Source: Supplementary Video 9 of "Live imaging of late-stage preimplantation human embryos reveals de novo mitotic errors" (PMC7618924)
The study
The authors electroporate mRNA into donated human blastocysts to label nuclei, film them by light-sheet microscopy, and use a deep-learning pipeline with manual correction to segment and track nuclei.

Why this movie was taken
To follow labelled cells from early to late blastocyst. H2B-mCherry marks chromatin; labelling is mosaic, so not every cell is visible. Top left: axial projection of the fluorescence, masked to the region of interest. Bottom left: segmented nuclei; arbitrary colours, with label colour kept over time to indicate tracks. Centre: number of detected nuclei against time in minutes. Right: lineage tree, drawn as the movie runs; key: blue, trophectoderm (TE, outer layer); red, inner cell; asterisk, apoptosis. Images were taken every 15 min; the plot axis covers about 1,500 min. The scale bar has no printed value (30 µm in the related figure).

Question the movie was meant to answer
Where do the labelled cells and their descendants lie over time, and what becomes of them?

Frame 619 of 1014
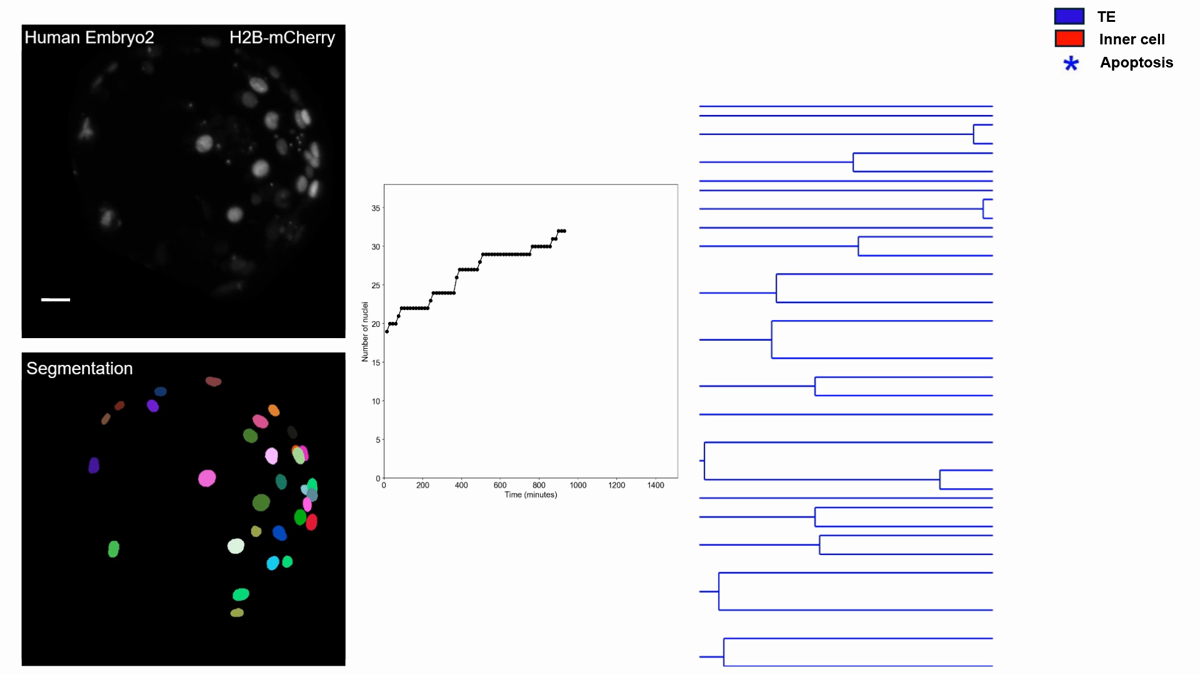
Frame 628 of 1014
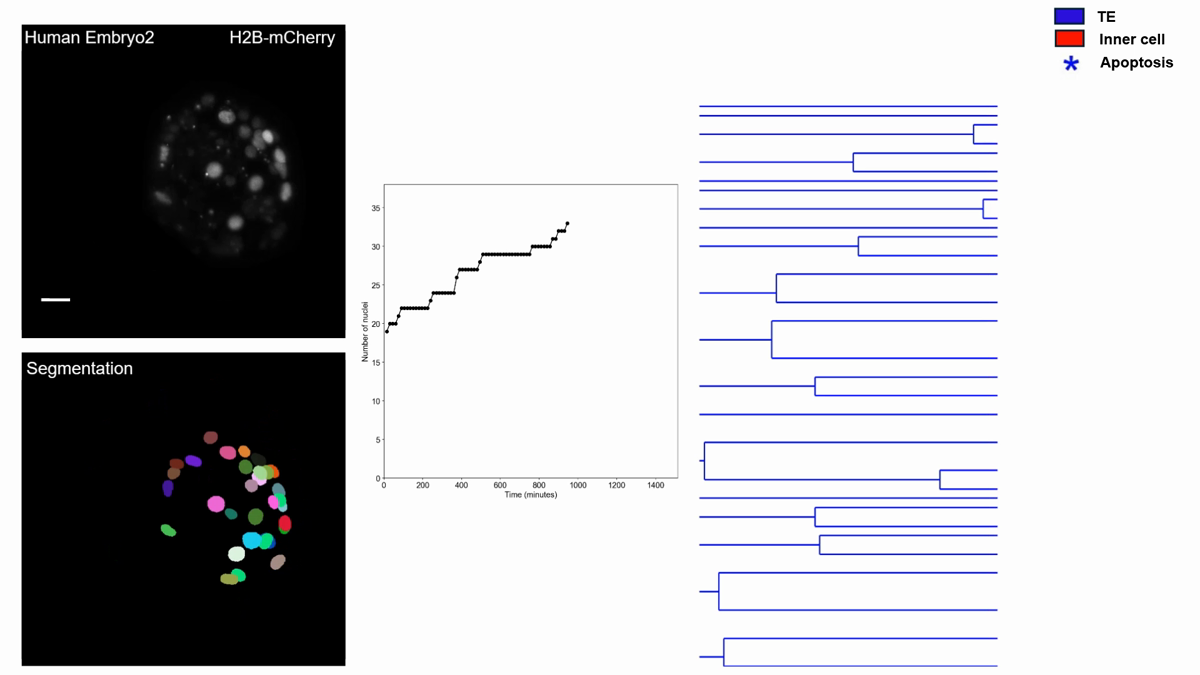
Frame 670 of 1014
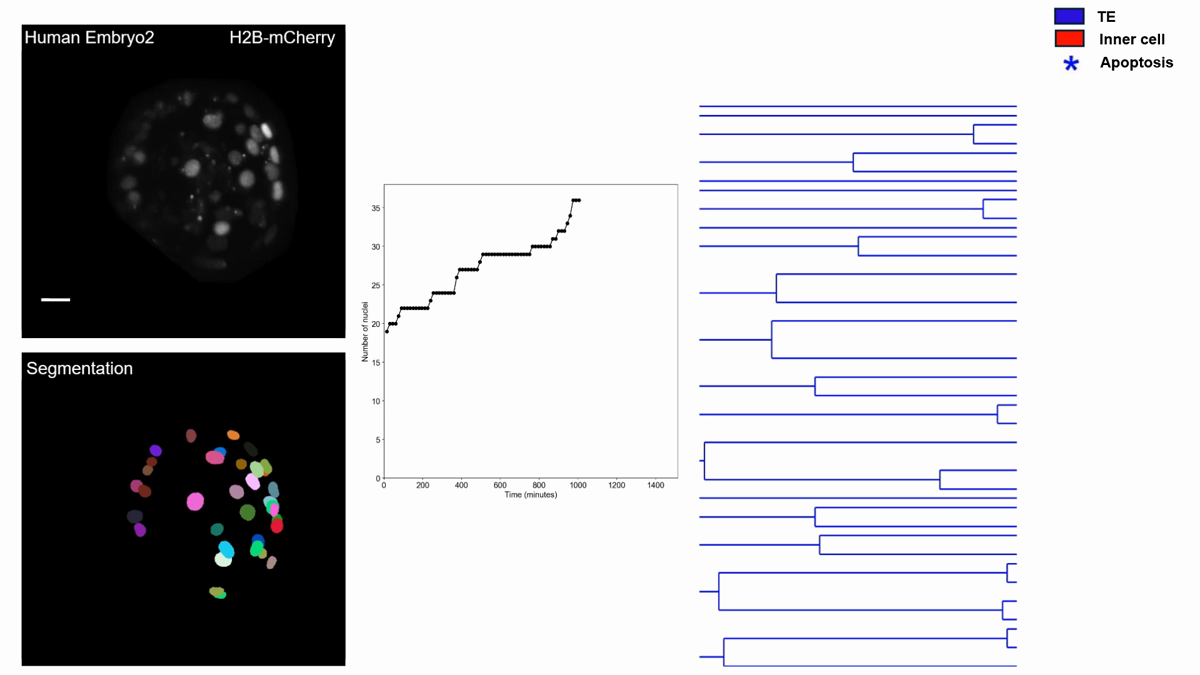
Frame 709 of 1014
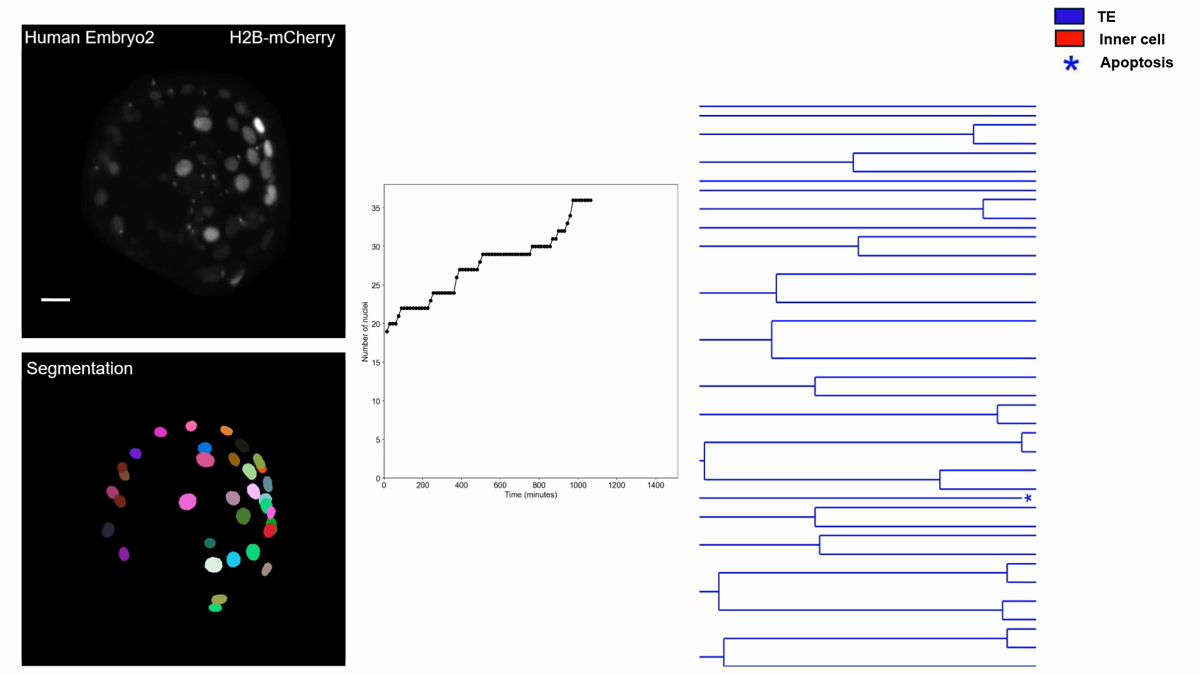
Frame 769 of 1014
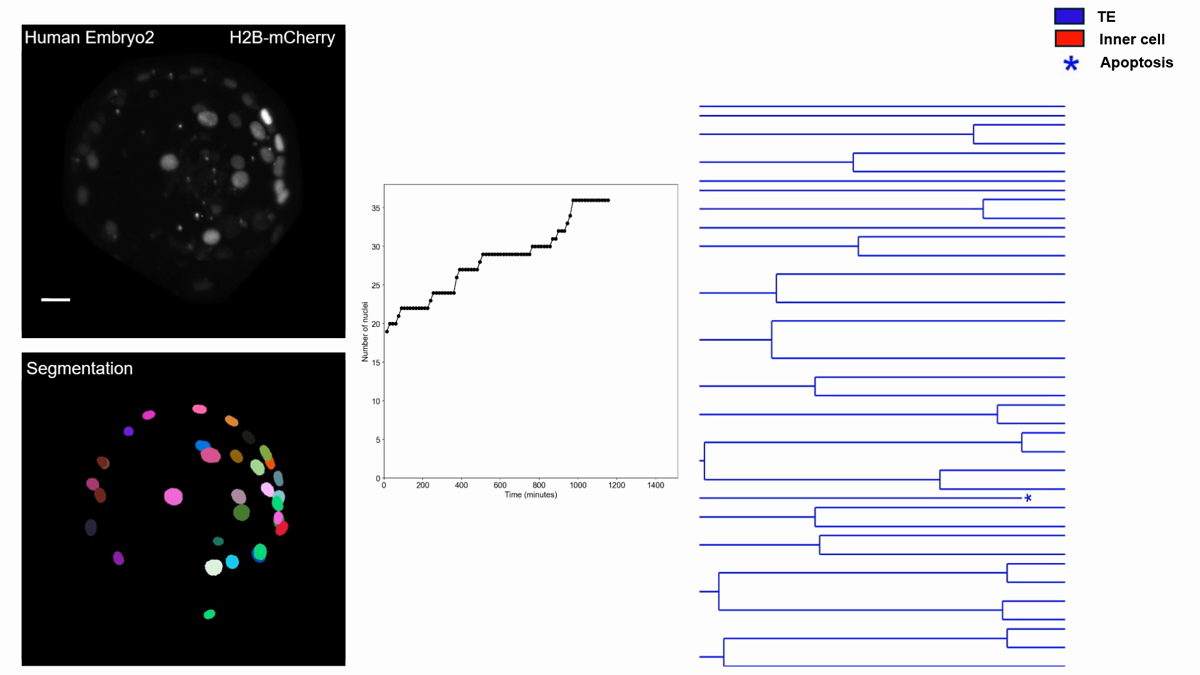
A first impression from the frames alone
The two collapses give way on opposite sides, each time on the side where a labelled cell is in mitosis. Seen: between frames 619 and 628 the far wall jumps inward two to three times further than the cluster side. The projected distance from the central reference nucleus to the far wall roughly halves, while its distance to the cluster shrinks by about a third. Between frames 892 and 901 this reverses: far-wall nuclei barely move, and the reference-to-cluster distance shrinks by roughly two thirds. The cluster then forms a nearly straight column, so the embryo looks D-shaped. Before the first collapse the condensing cells were the isolated far-wall pair; before the second, the clumpy cell was in the upper cluster, and a lower-cluster division had finished about 45 min earlier. The notes saw mitosis near both collapses and the asymmetry of the second, but not the reversal or the match of sides. Inference: recoil may start where a rounding cell locally loosens the seal or softens the wall. A changing attachment to the zona or mount, drift or rotation could also explain it, and two events are few.

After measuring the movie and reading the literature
Embryo collapses shift sides; mitosis link unproven
One filmed human blastocyst deflates twice, in projection mostly from its left wall the first time and mostly from its right the second, but dividing cells were too common and too spread out to say that they choose the side.

Three tests that the claim needs could not be run from this movie: 3D strain after removing rotation, detection of the zona or well wall, and sight of junctions and unlabelled mitoses within the 15-min gaps. What follows is therefore about one embryo in projection.

The blastocyst in Video 9 deflates twice, each time inside one imaging step (619-629 and 891-901). In the first collapse, distances from the large nucleus over the cavity fall to 0.43-0.48 for three far-wall nuclei and to a median 0.60 for eleven cluster nuclei. In the second, five far-wall distances keep 0.78-0.90 and eight cluster distances fall to a median 0.34. The side thus reverses in 2 of 2 large collapses, and sideways drift cannot do this. One measurement is less favourable: distances within the far group and within the cluster shrink to 0.44 and 0.70 in the first collapse but 0.74 and 0.64 in the second, a weak contrast.

Overall shrinkage is equal (0.55). The left edge does most of the moving first and the right edge second, with re-expansion mainly back to that side. Partial contact could explain this: embryos sit in microwells, and human blastocysts can contract while part of the surface still touches the zona. But contact is inferred, and in the other embryo two of four shrinkages move both lateral edges. A roll of the embryo would also shift the reference nucleus; a sphere-rotation fit beats an affine one but is too flexible to decide.

The mitotic match does not hold as stated. Two far-wall nuclei are condensed before the first collapse, yet an upper-cluster nucleus is in mitosis at 639 and divided by 649, and labels alone add a lower-cluster division. Before the second, the clumped cluster nucleus is there, but most labelled cells lie in the cluster. The tree holds 21 divisions, whose windows cover 51-73% of the movie, so two coincidences are unremarkable. Mosaic labelling means a link is unsupported rather than disproved.

The paper reports cycles of growth and collapse. I saw its text and legends only, since no figure files were available and the Reporting Summary gave no text. I found no analysis of collapse side. The nearest opened work is PMC6334947, which leaves only the reversal of side as new. A mouse link between mitosis and collapse is recalled but was not opened.

Conclusion: a projected asymmetry that reverses between two ordinary collapses of one embryo, of untested cause, and no support for mitosis choosing the side.

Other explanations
1) Roll about an in-plane axis plus near-uniform shrinkage, probability 0.3. For: the reference lies over the cavity, so a roll shifts it sideways; sphere fit rms 7.0-7.4 px beats affine 8.8-8.9; the weak internal-distance asymmetry in collapse 2 also favours it. Against: free front/back signs, parameters at bounds, several nuclei >10 px off. Not excluded.
2) Local yielding or leak at a mitotic cell sets the side, 0.1. For: the isolated far pair was condensed before collapse 1 and a cluster cell was clumped before collapse 2. Against: cluster mitosis also around collapse 1; high base rate; most labelled nuclei lie in the cluster, so a cluster match is the default; 2 events; in Embryo3's 06:00 shrinkage a division is visible right of centre while left nuclei move at least as far as right ones.
3) Regional stiffness or thin wall, 0.1. For: few labelled nuclei in the far wall. Against: side reverses in one embryo; real cell density unknown under mosaic label.
4) Editing, masking or tracking artefact as the cause of the collapses: rejected. Masks do clip the lower region at 841-891, but raw and segmented images agree and re-expansion is gradual.

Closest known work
Nearest opened: PMC6334947: human thawed blastocysts filmed every 5 min; contraction is the surface separating from the zona, with a 70%-separated example; more contractions with fewer TE cells per area, and TE distribution is suggested as a factor. Same: human collapse with incomplete separation. Left as new here: a reversal of side between two collapses of one embryo, in projection.
PMC7618924 (opened): growth and collapse cycles in this study; no side or mitosis analysis in the passages read.
PMC10158982 (opened): review; tight-junction seal prevents collapse; no side information.
PMC13571819 (opened): lumen biophysics review; 'burst-heal oscillators driven by transient barrier failure'; no collapse site in the passages read.
PMC6912163 (opened): no match to search words.
From memory, not opened: Chan et al. 2019, mouse blastocyst collapse linked to mitotic entry and junction leakage. A lead only.

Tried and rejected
First edge plots included panel borders; redone. ROI-mask widths in a check picked up constant borders or text and were not used. Rotating-sphere fit inconclusive. Video 7 edges jump because of masking or missed nuclei, so small collapses there cannot be excluded. Video 2's right edge is partly set by a bright fixed object, so its lateral comparisons are weak. I could not assign mitotic sides at all four Embryo3 shrinkages. Some dense-cluster colour matches were ambiguous; far-wall and reference matches are clear. I did not run a permutation test of mitotic side or repeat the distances with other reference nuclei.

